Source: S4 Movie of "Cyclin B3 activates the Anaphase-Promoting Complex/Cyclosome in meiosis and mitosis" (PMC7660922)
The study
The authors ask what Cyclin B3 (CycB3), a partner of the kinase Cdk1, does in meiosis and mitosis in Drosophila, and whether it has any link to the Anaphase-Promoting Complex/Cyclosome (APC/C), which marks proteins such as Cyclin B for destruction. They use eggs, embryos and cultured cells.

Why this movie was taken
It shows a cultured Drosophila D-Mel (d.mel-2) cell treated with double-stranded RNA against CycB3; a separate movie shows a control cell. Panels, left to right: CycB-GFP (green, tagged Cyclin B), used to follow Cyclin B level and location; Lamin-RFP (magenta, tagged lamin, used to follow the nuclear envelope); merge. Live spinning-disk confocal, projection of 2 planes through the nucleus, one frame every 4 min. The printed clock runs from -48 to 120 min; the caption does not say what event is time zero. Scale bar 10 µm. Neighbouring cells are also partly in view.

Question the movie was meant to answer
In a cell depleted of CycB3, how do the level and location of Cyclin B change over time, and how does the cell go through division?

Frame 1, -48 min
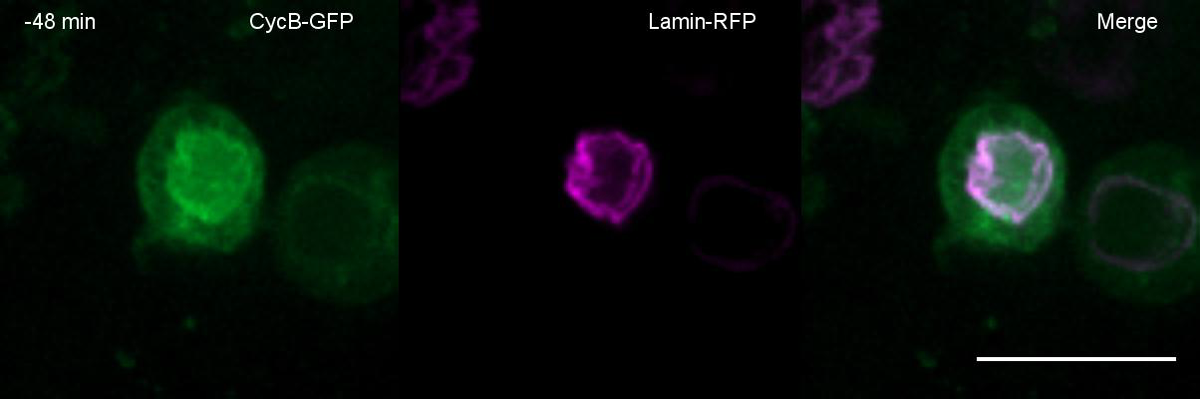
The cell at the centre is most likely in prophase or the last stretch of G2, with Cyclin B already built up and entering the nucleus. CycB-GFP fills the cytoplasm but is brighter inside the nucleus, within a Lamin-RFP rim that is still continuous, so the envelope has not broken down. The lamina is deeply creased, which fits early mitotic remodelling, though lamin overexpression can also fold nuclei. The neighbour has a smooth lamina and weak CycB-GFP that is not concentrated in its nucleus, as expected of an interphase cell, although tagged-protein expression may simply differ between cells.

In animal cells generally, Cyclin B accumulates through G2, largely in the cytoplasm, and activates Cdk1. The complex moves into the nucleus around prophase and helps drive chromosome condensation, envelope disassembly and spindle assembly. Once kinetochores are attached, the spindle checkpoint releases the APC/C, which ubiquitinates Cyclin B for proteasomal destruction. Cdk1 activity falls, and the cell can enter anaphase, rebuild its nuclei and divide.

Here RNAi is meant to remove CycB3, another Cdk1 partner. If CycB3-Cdk1 promotes APC/C activity, Cyclin B should persist and mitotic exit should be delayed or blocked; if not, it should vanish on schedule. This single frame cannot yet distinguish them.

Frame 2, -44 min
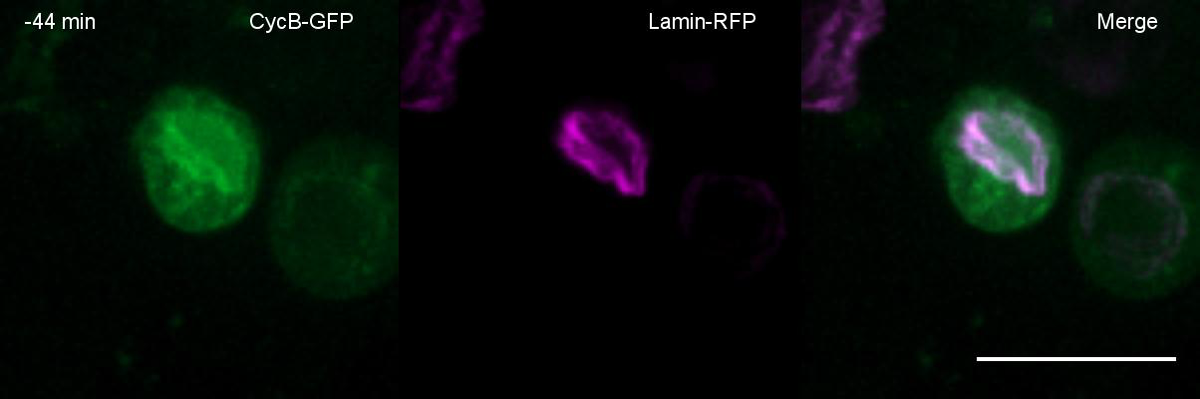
The nucleus is being deformed while its envelope still holds. In 4 min the lamina goes from a broad, creased outline to a narrower one, with one face flattened or pushed inward and more cytoplasm beside it. Microtubules and motors pushing or pulling on the envelope, as centrosomes do in prophase in other cells, could cause this. Rotation of an already folded nucleus could look the same in two planes.

CycB-GFP stays high and still marks the nucleus, most strongly along the folded side, but it stands out less from the cytoplasm (about 1.6 times, from 1.8). Early leakage is possible, though the Lamin-RFP rim remains largely continuous, so I would not call envelope breakdown. A pointed corner of the cell has retracted into a smoother outline, consistent with mitotic rounding but not proof of it.

The earlier note leaned too much on the creases: another neighbour, with little CycB-GFP, has an equally folded, bright lamina, so lamin expression may explain them. Nothing here yet tests Cyclin B destruction.

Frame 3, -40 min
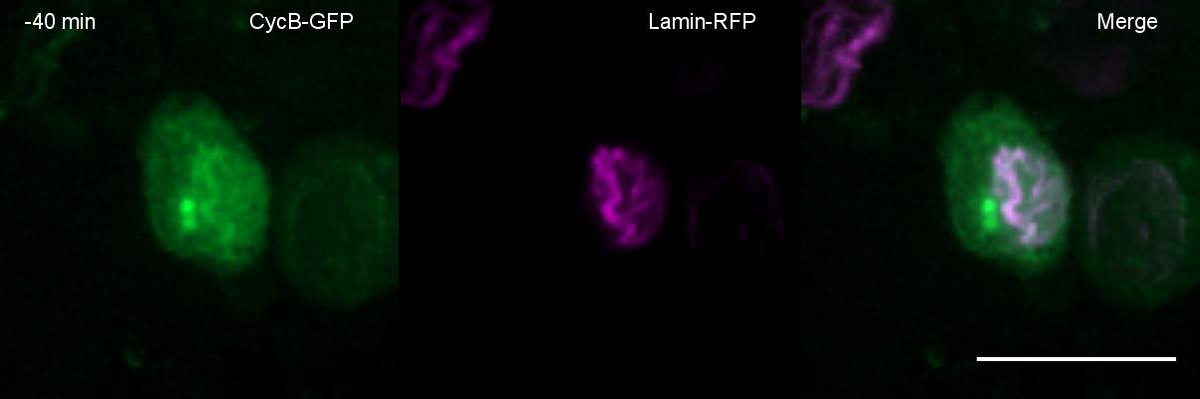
The cell is probably still in late G2 or early prophase, with Cyclin B now visible on what look like its centrosomes. Two bright CycB-GFP foci sit side by side, about 1 µm apart, in the cytoplasm against an indented face of the nucleus. That position and pairing fit duplicated centrosomes that have not yet separated, although aggregates are possible. In human cells, Cyclin B1-Cdk1 is first activated at centrosomes in prophase, so recruitment here would fit mitotic entry. The foci may instead have moved into the two imaged planes, since the nucleus has also turned and shifted to one side.

The indentation facing the foci supports microtubule forces from the centrosomes shaping the nucleus, but does not prove it. Lamin-RFP is more folded yet still bounds the nucleus, and CycB-GFP remains modestly enriched inside, so envelope breakdown has not clearly begun. The cell is more oval than before, which weakens my earlier suggestion of mitotic rounding. Cyclin B shows no clear loss.

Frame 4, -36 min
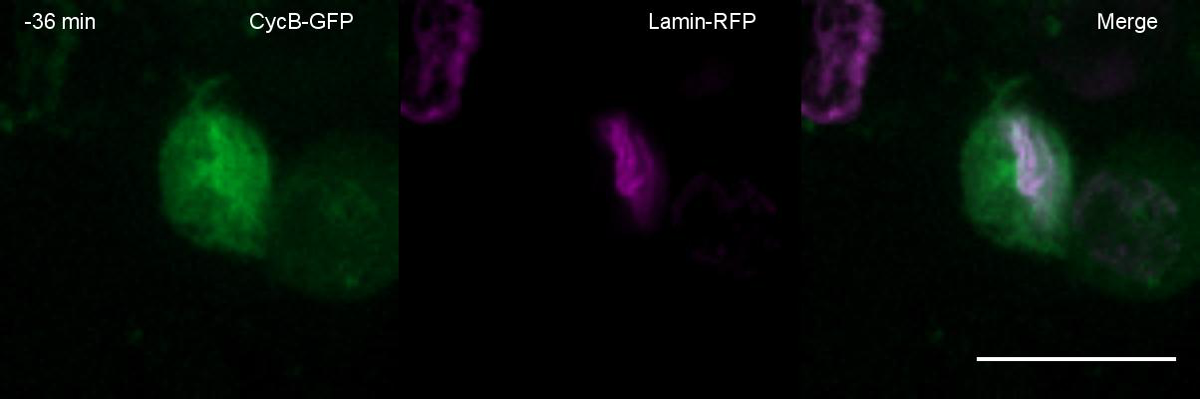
The cell still seems to be before envelope breakdown, and its nucleus keeps changing shape. Lamin-RFP now outlines a narrow, elongated nucleus, roughly 2-3 µm wide where it was 3-4 µm, still folded but bounded and lying toward one side of the cell. Cytoskeletal forces may be squeezing it, or a flattened nucleus may have turned edge-on; two planes cannot separate these.

The paired CycB-GFP foci are no longer distinct. A diffuse brighter patch remains in the cytoplasm against the nucleus, so the putative centrosomes have probably moved out of the imaged planes, though Cyclin B could also have dispersed from them. Cyclin B destruction is unlikely, because CycB-GFP stays high in the cytoplasm and around the nucleus.

The cell body is more compact, but it now shows a thin, forked protrusion. That suggests a cell still remodelling its surface, so late G2 remains as plausible as prophase, and my first note leaned too far toward prophase.

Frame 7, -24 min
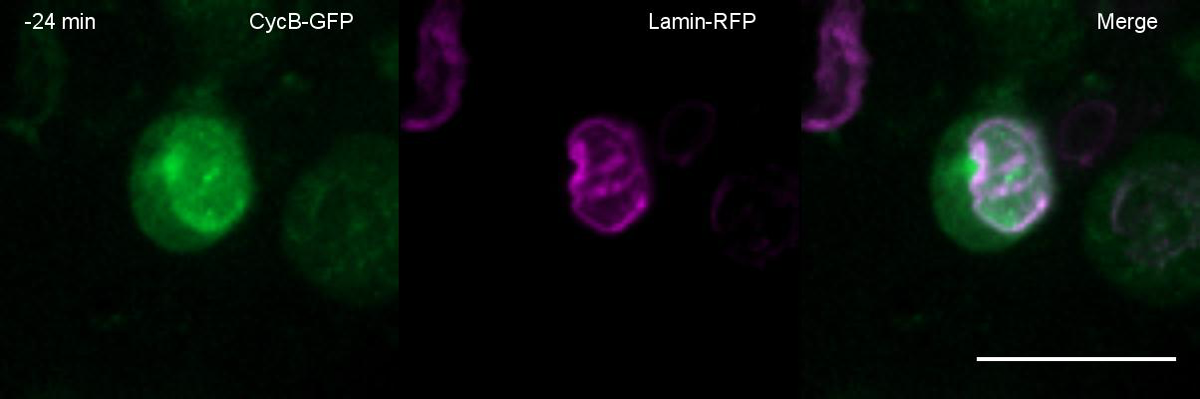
The cell has probably entered prophase, with Cyclin B concentrating in a nucleus that is still enclosed. CycB-GFP again stands out inside the nucleus over the cytoplasm, and Lamin-RFP forms a continuous, folded rim about 4 by 6 µm, so this looks like import or retention rather than mixing after envelope breakdown. That argues against the early leakage I raised at -44 min. The cell's ragged edge and most of its protrusion have given way to a rounder outline, as expected of mitotic rounding, though its shape has fluctuated before.

A bright CycB-GFP patch persists in the cytoplasm where the lamina is indented, moving with the nucleus. This strengthens the case for a centrosomal pool whose microtubules press on the envelope. Small foci inside the nucleus may be Cyclin B on chromatin, or cytoplasm caught in lamina folds.

The narrow nucleus at -36 min was probably a flattened one seen edge-on, not one being squeezed. Cyclin B remains abundant, so its destruction is still untested.

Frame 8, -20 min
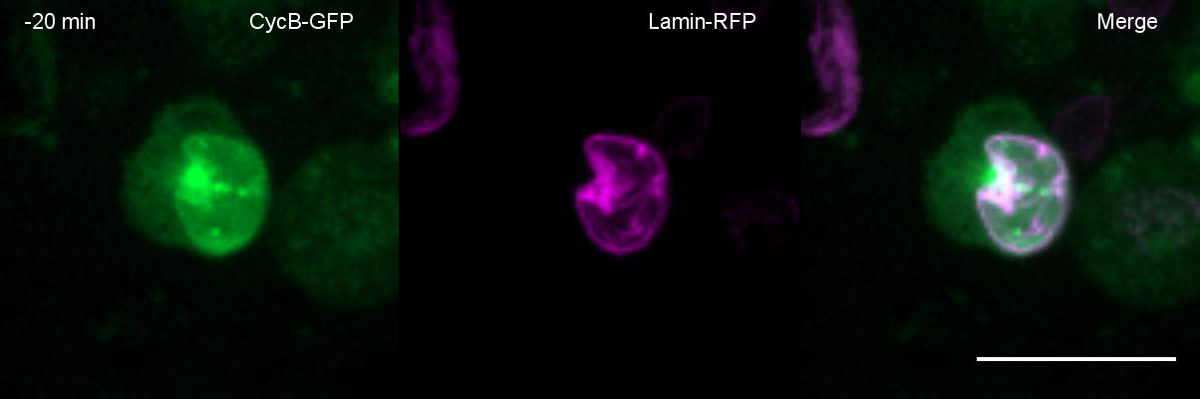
The nuclear envelope is being folded into a deep notch around the brightest Cyclin B, while bulk Cyclin B has hardly moved yet. Lamin-RFP still bounds the nucleus, and its rim is smoother except at the notch, where folded lamina piles up. A bright CycB-GFP patch sits there, as expected if centrosomal microtubules are pulling or pushing the envelope inward. Some of its brightness is lamin signal leaking into this channel, but its core, in the mouth of the notch, is Cyclin B.

Away from the patch, the nucleus is no brighter than at -24 min and the cytoplasm only about 6% dimmer, so nuclear enrichment has risen just from about 1.8 to 2 times. That could be the start of import. In other animal cells, active Cyclin B-Cdk1 promotes its own nuclear import in late prophase. The cell's signal in these two planes has also risen by about a fifth, so rounding, focus or synthesis could contribute.

Some CycB-GFP foci inside the nucleus line up with the fold, and may be centrosomal material caught in it; others could be on chromatin. The cell outline is lobed again, so the rounding I noted at -24 min was not sustained.

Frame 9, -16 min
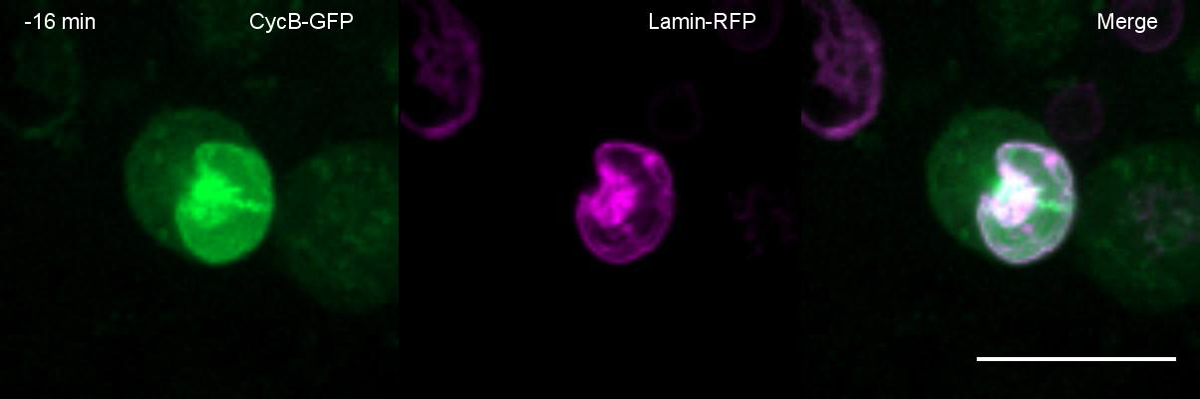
Cyclin B import is now clearly under way and the cell looks to be in late prophase. In 4 min CycB-GFP brightens by nearly a fifth in the nucleus and dims by under a tenth in the cytoplasm, raising enrichment from about 2 to 2.5 times. The nuclear gain exceeds the cytoplasmic loss in these planes, so cytoplasm above and below, or new synthesis, probably contributes. That contrast, with a Lamin-RFP rim that is still bounded, means the envelope is still a working barrier. The cell has also lost its lobe and become nearly circular, so mitotic rounding is now more convincing, though earlier rounding reversed.

The notch has pushed toward the middle of the nucleus, gathering more lamina into a dense mass. CycB-GFP looks strong there too, but part of that is lamin signal leaking into its channel. Microtubules from centrosomes in the notch probably drive the folding. In other Drosophila cells the envelope first opens at the poles, where astral microtubules enter (PMC6003134), so this is a likely weak point, but no gap is resolved.

The nuclear foci now form a streak from the notch to the far rim, with little lamin along it. This weakens my suggestion that a lamina fold trapped them; Cyclin B on chromatin or an intranuclear structure is possible. Nothing suggests net Cyclin B destruction yet.

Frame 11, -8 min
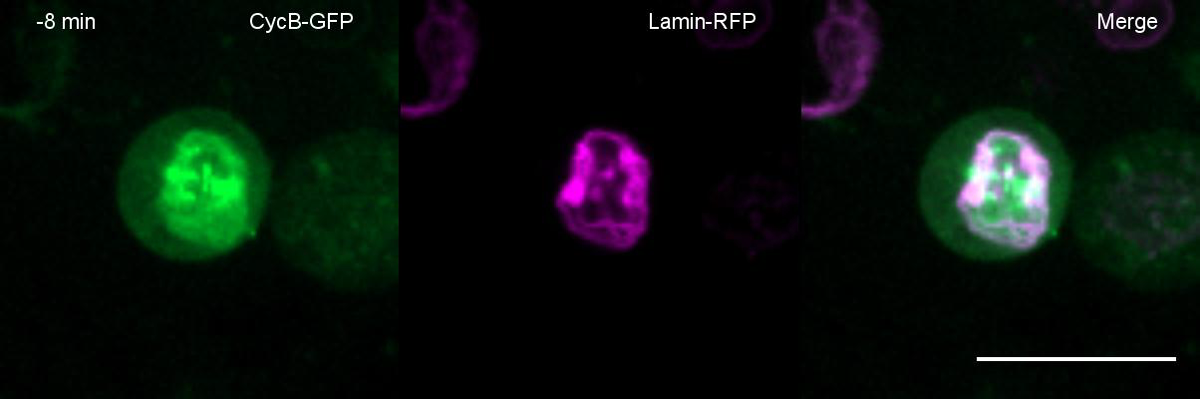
The cell is probably finishing prophase or starting prometaphase, setting up two spindle poles on opposite sides of its nucleus. The single notch has opened out, and Lamin-RFP now gathers in two dense masses facing each other. The second mass has grown from a small thickening on the far rim, so one centrosome has probably moved round to that side while the other stayed near the notch. Nuclear rotation could contribute, but would not by itself explain that growth.

CycB-GFP is also strong beside both masses. Its long nuclear streak has become a short central bar, lying across the presumed pole-to-pole axis and flanked by darker gaps. This could be Cyclin B on gathering chromosomes, with the gaps excluding it, but no DNA marker confirms that.

The nucleus is now central and the cell almost perfectly round, so rounding has been sustained. Cyclin B remains enriched within a deformed but still largely bounded lamina. Drosophila cells often keep lamina around the spindle after the envelope becomes permeable, so that rim cannot prove an intact barrier. Cyclin B shows no clear loss.

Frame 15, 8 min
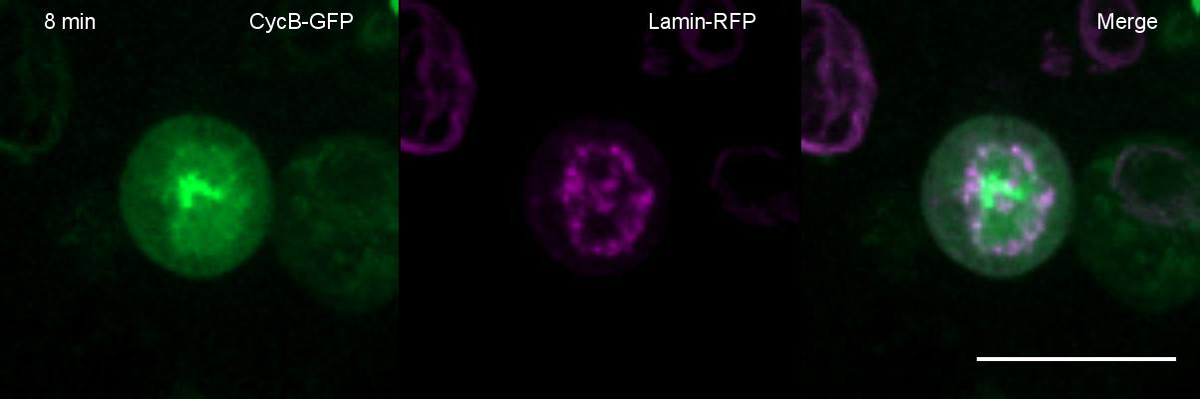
The cell has crossed into prometaphase: its nuclear barrier has failed and the lamina is now coming apart. Both markers escape together and gradually. Nuclear CycB-GFP has slipped by 0 min, when it is still more than twice the cytoplasm, and has fallen by about a quarter from its peak by 8 min. A faint Lamin-RFP haze appears in the cytoplasm at 0 min, while the rim is still largely continuous, and thickens as that rim thins at 4 min and becomes a broken string of beads. Cdk1 phosphorylation of lamins is known to drive such disassembly. Time zero is therefore probably set at the first release of lamin; in the matched control cell, too, haze and fading of the nucleus centre on 0 min, but there the nucleus empties within about 4 min.

CycB-GFP is also held on a compact, bent structure at the cell centre. It formed as two patches beside the opposing lamina masses drew together, so it is probably a young spindle or kinetochores on gathering chromosomes. This makes my -8 min reading of a chromosome bar premature.

Dimming in the nucleus fits redistribution, not destruction. Cyclin B is still abundant, as expected this early whether or not CycB3 is needed.

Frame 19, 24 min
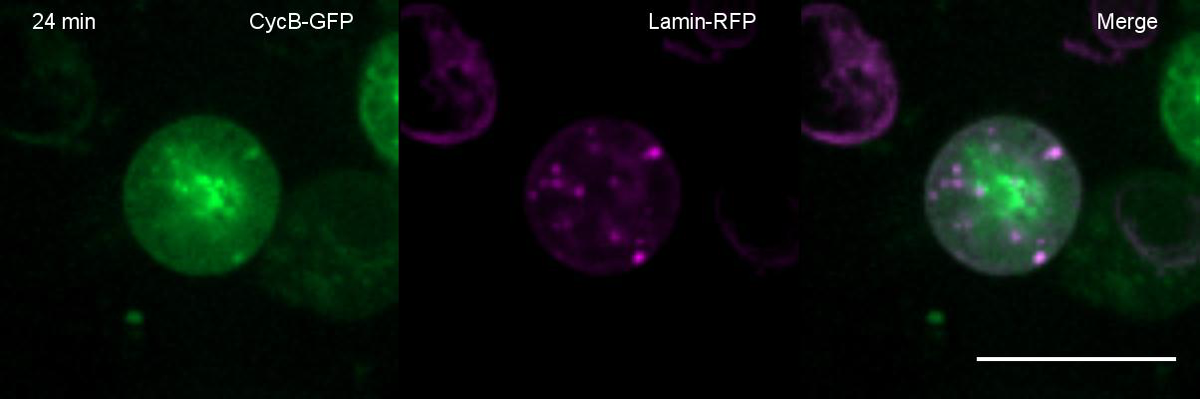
The cell is in prometaphase, probably building its spindle while the last of the lamina is dismantled. By 12-16 min the beaded Lamin-RFP rim had come apart into scattered puncta within a cytoplasmic haze. Fewer remain now, the brightest two at the cell edge. Most lamin has probably become soluble, with remnants merging or being cleared outward from the spindle region, though some may have left the imaged planes.

CycB-GFP gathered from central clumps into a compact mass with fine rays at 16 min, then loosened into a cluster of foci. The rays favour Cyclin B on spindle microtubules, and the foci may be kinetochores. A spindle seen end-on or a monopolar one could both look star-like.

In Drosophila embryos Cyclin B disappears from the spindle before the cytoplasm, so the loosening could hint at local loss. However, the centre remains about twice as bright as the cytoplasm, which has not dimmed, and no anaphase is visible, so reorganization or drift in focus is likelier. In the matched control cell Cyclin B had left the chromosomes by 20 min and the cell was furrowing at 24 min. This cell is thus already later than that one, though one control cannot set the normal range.

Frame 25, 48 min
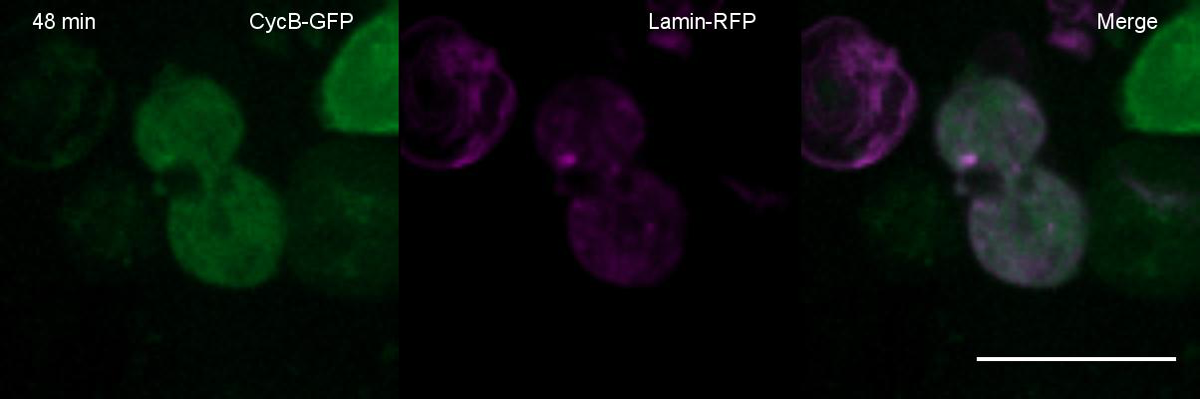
The cell has finished building its spindle, left metaphase and is now dividing, so CycB3 RNAi has not blocked mitotic exit here. By 28 min CycB-GFP outlined a bipolar spindle, ruling out the monopolar one I considered. Cyclin B stayed there until 40 min, with mid-spindle foci that are probably kinetochores; this suggests the last attachments were still being made while the checkpoint held.

The exit was abrupt. At 44 min the spindle signal had faded sharply in a still-round cell, leaving only a few short, faint streaks at its middle, perhaps the last Cyclin B on kinetochores, chromosomes or spindle fibres. The cytoplasm had dimmed by under a tenth. By 48 min the streaks are gone and a deep furrow separates two lobes roughly along the former spindle axis. Anaphase itself is not resolved.

This fits local APC/C-driven destruction starting at the spindle, although release could contribute; the matched control loses central Cyclin B just as abruptly. Considerable CycB-GFP remains in both daughters, so destruction looks incomplete; slow degradation or excess tagged protein could explain that. Lamin-RFP is still dispersed, without nuclear rims.

Spindle loss came about 44 min after envelope breakdown, against about 20 min in the matched control. That suggests a delay, but another control cell, expressing different markers, reached anaphase only at about 50 min.

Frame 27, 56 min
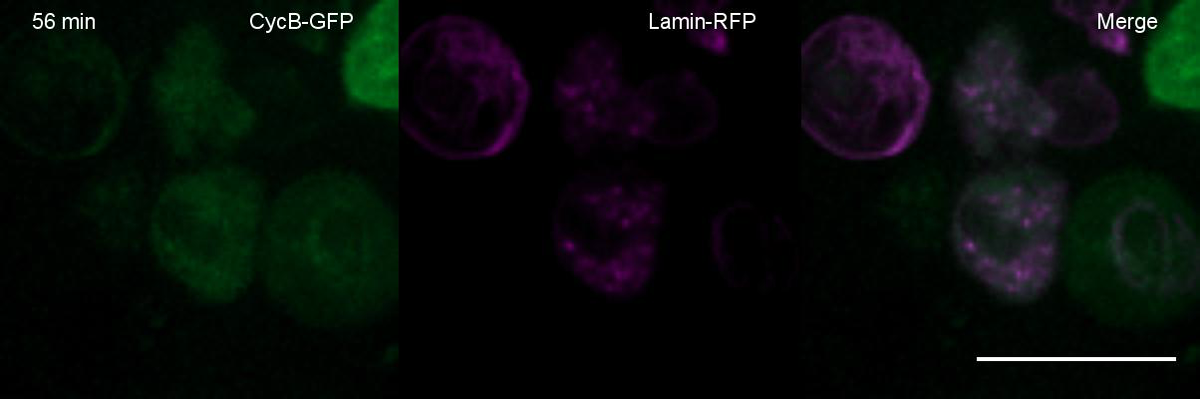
The daughters are completing mitotic exit: Cyclin B keeps falling while the lamina starts to rebuild. By 52 min the furrow has parted the two cells with no bridge visible, though a thin one could lie outside the imaged planes. CycB-GFP then drops further in both daughters by 56 min, to less than half of its 44 min level once leaked lamin signal is removed, while the bright neighbour stays bright, so bleaching is an unlikely cause. Continued APC/C-driven destruction fits best, although flattening or focus could contribute. My 48 min suggestion of incomplete destruction was premature; the cytoplasmic pool was still being cleared.

Lamin-RFP has condensed from haze into coarse puncta, and at 52 min it formed a closed outline, about 2 by 3 µm, in the lower daughter at the side away from the division plane. That is probably a re-forming nucleus, as expected once Cdk1 activity falls and lamins are dephosphorylated. It is not distinct at 56 min, so it probably left focus. The dark cavity in that daughter is more likely a vacuole than a nucleus, because a similar cavity, empty of both markers, already lay beside the spindle before division.

The upper daughter's ragged outline suggests it is losing its mitotic rounding.

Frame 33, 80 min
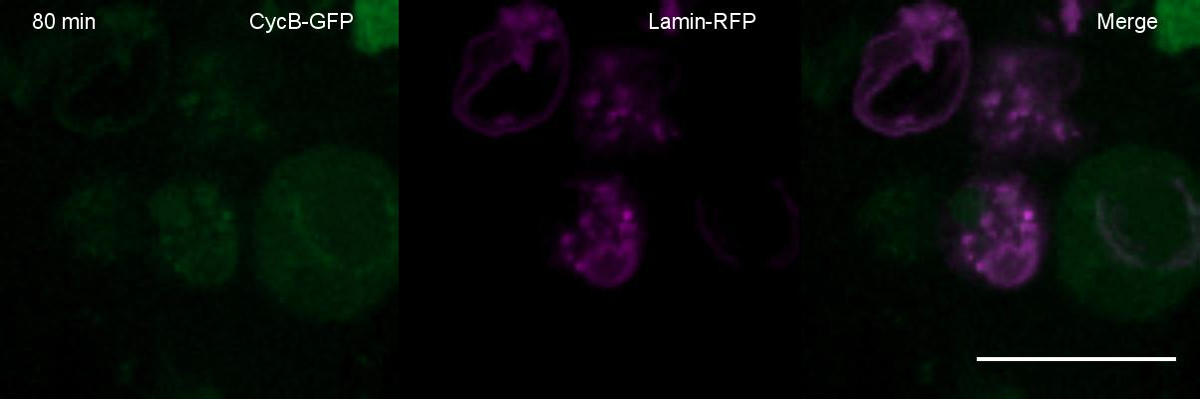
The daughters have nearly finished clearing Cyclin B and are entering interphase, rebuilding their lamina. CycB-GFP fades gradually in both, from an obvious cytoplasmic signal to faint specks, while the neighbour with moderate CycB-GFP barely dims, so bleaching alone is unlikely. Cyclin B therefore has a fast spindle loss around anaphase and a slower cytoplasmic loss, probably through continuing APC/C activity, which also clears Cyclin B throughout anaphase in other Drosophila cells (PMC6706241). The matched control's cytoplasm halves in about 10 min once loss begins, much as here, so the destruction step itself is not obviously slowed. Some remaining specks, and a thin ring at 76 min, match Lamin-RFP, so they are probably bleed-through rather than Cyclin B.

In the lower daughter, Lamin-RFP concentrates on the side away from the division plane and shows a small closed rim at 60 min and again, about 2 µm wide, at 76 min, still recognizable at 80 min. This supports the nucleus seen there at 52 min. The dark cavity gathered lamin puncta around it but no such rim, as expected of a vacuole. Many lamin puncta remain unincorporated, and the upper daughter shows no clear rim; its nucleus may lie out of focus. That daughter rounded again at 60 min, so my 56 min reading of lost rounding was premature.

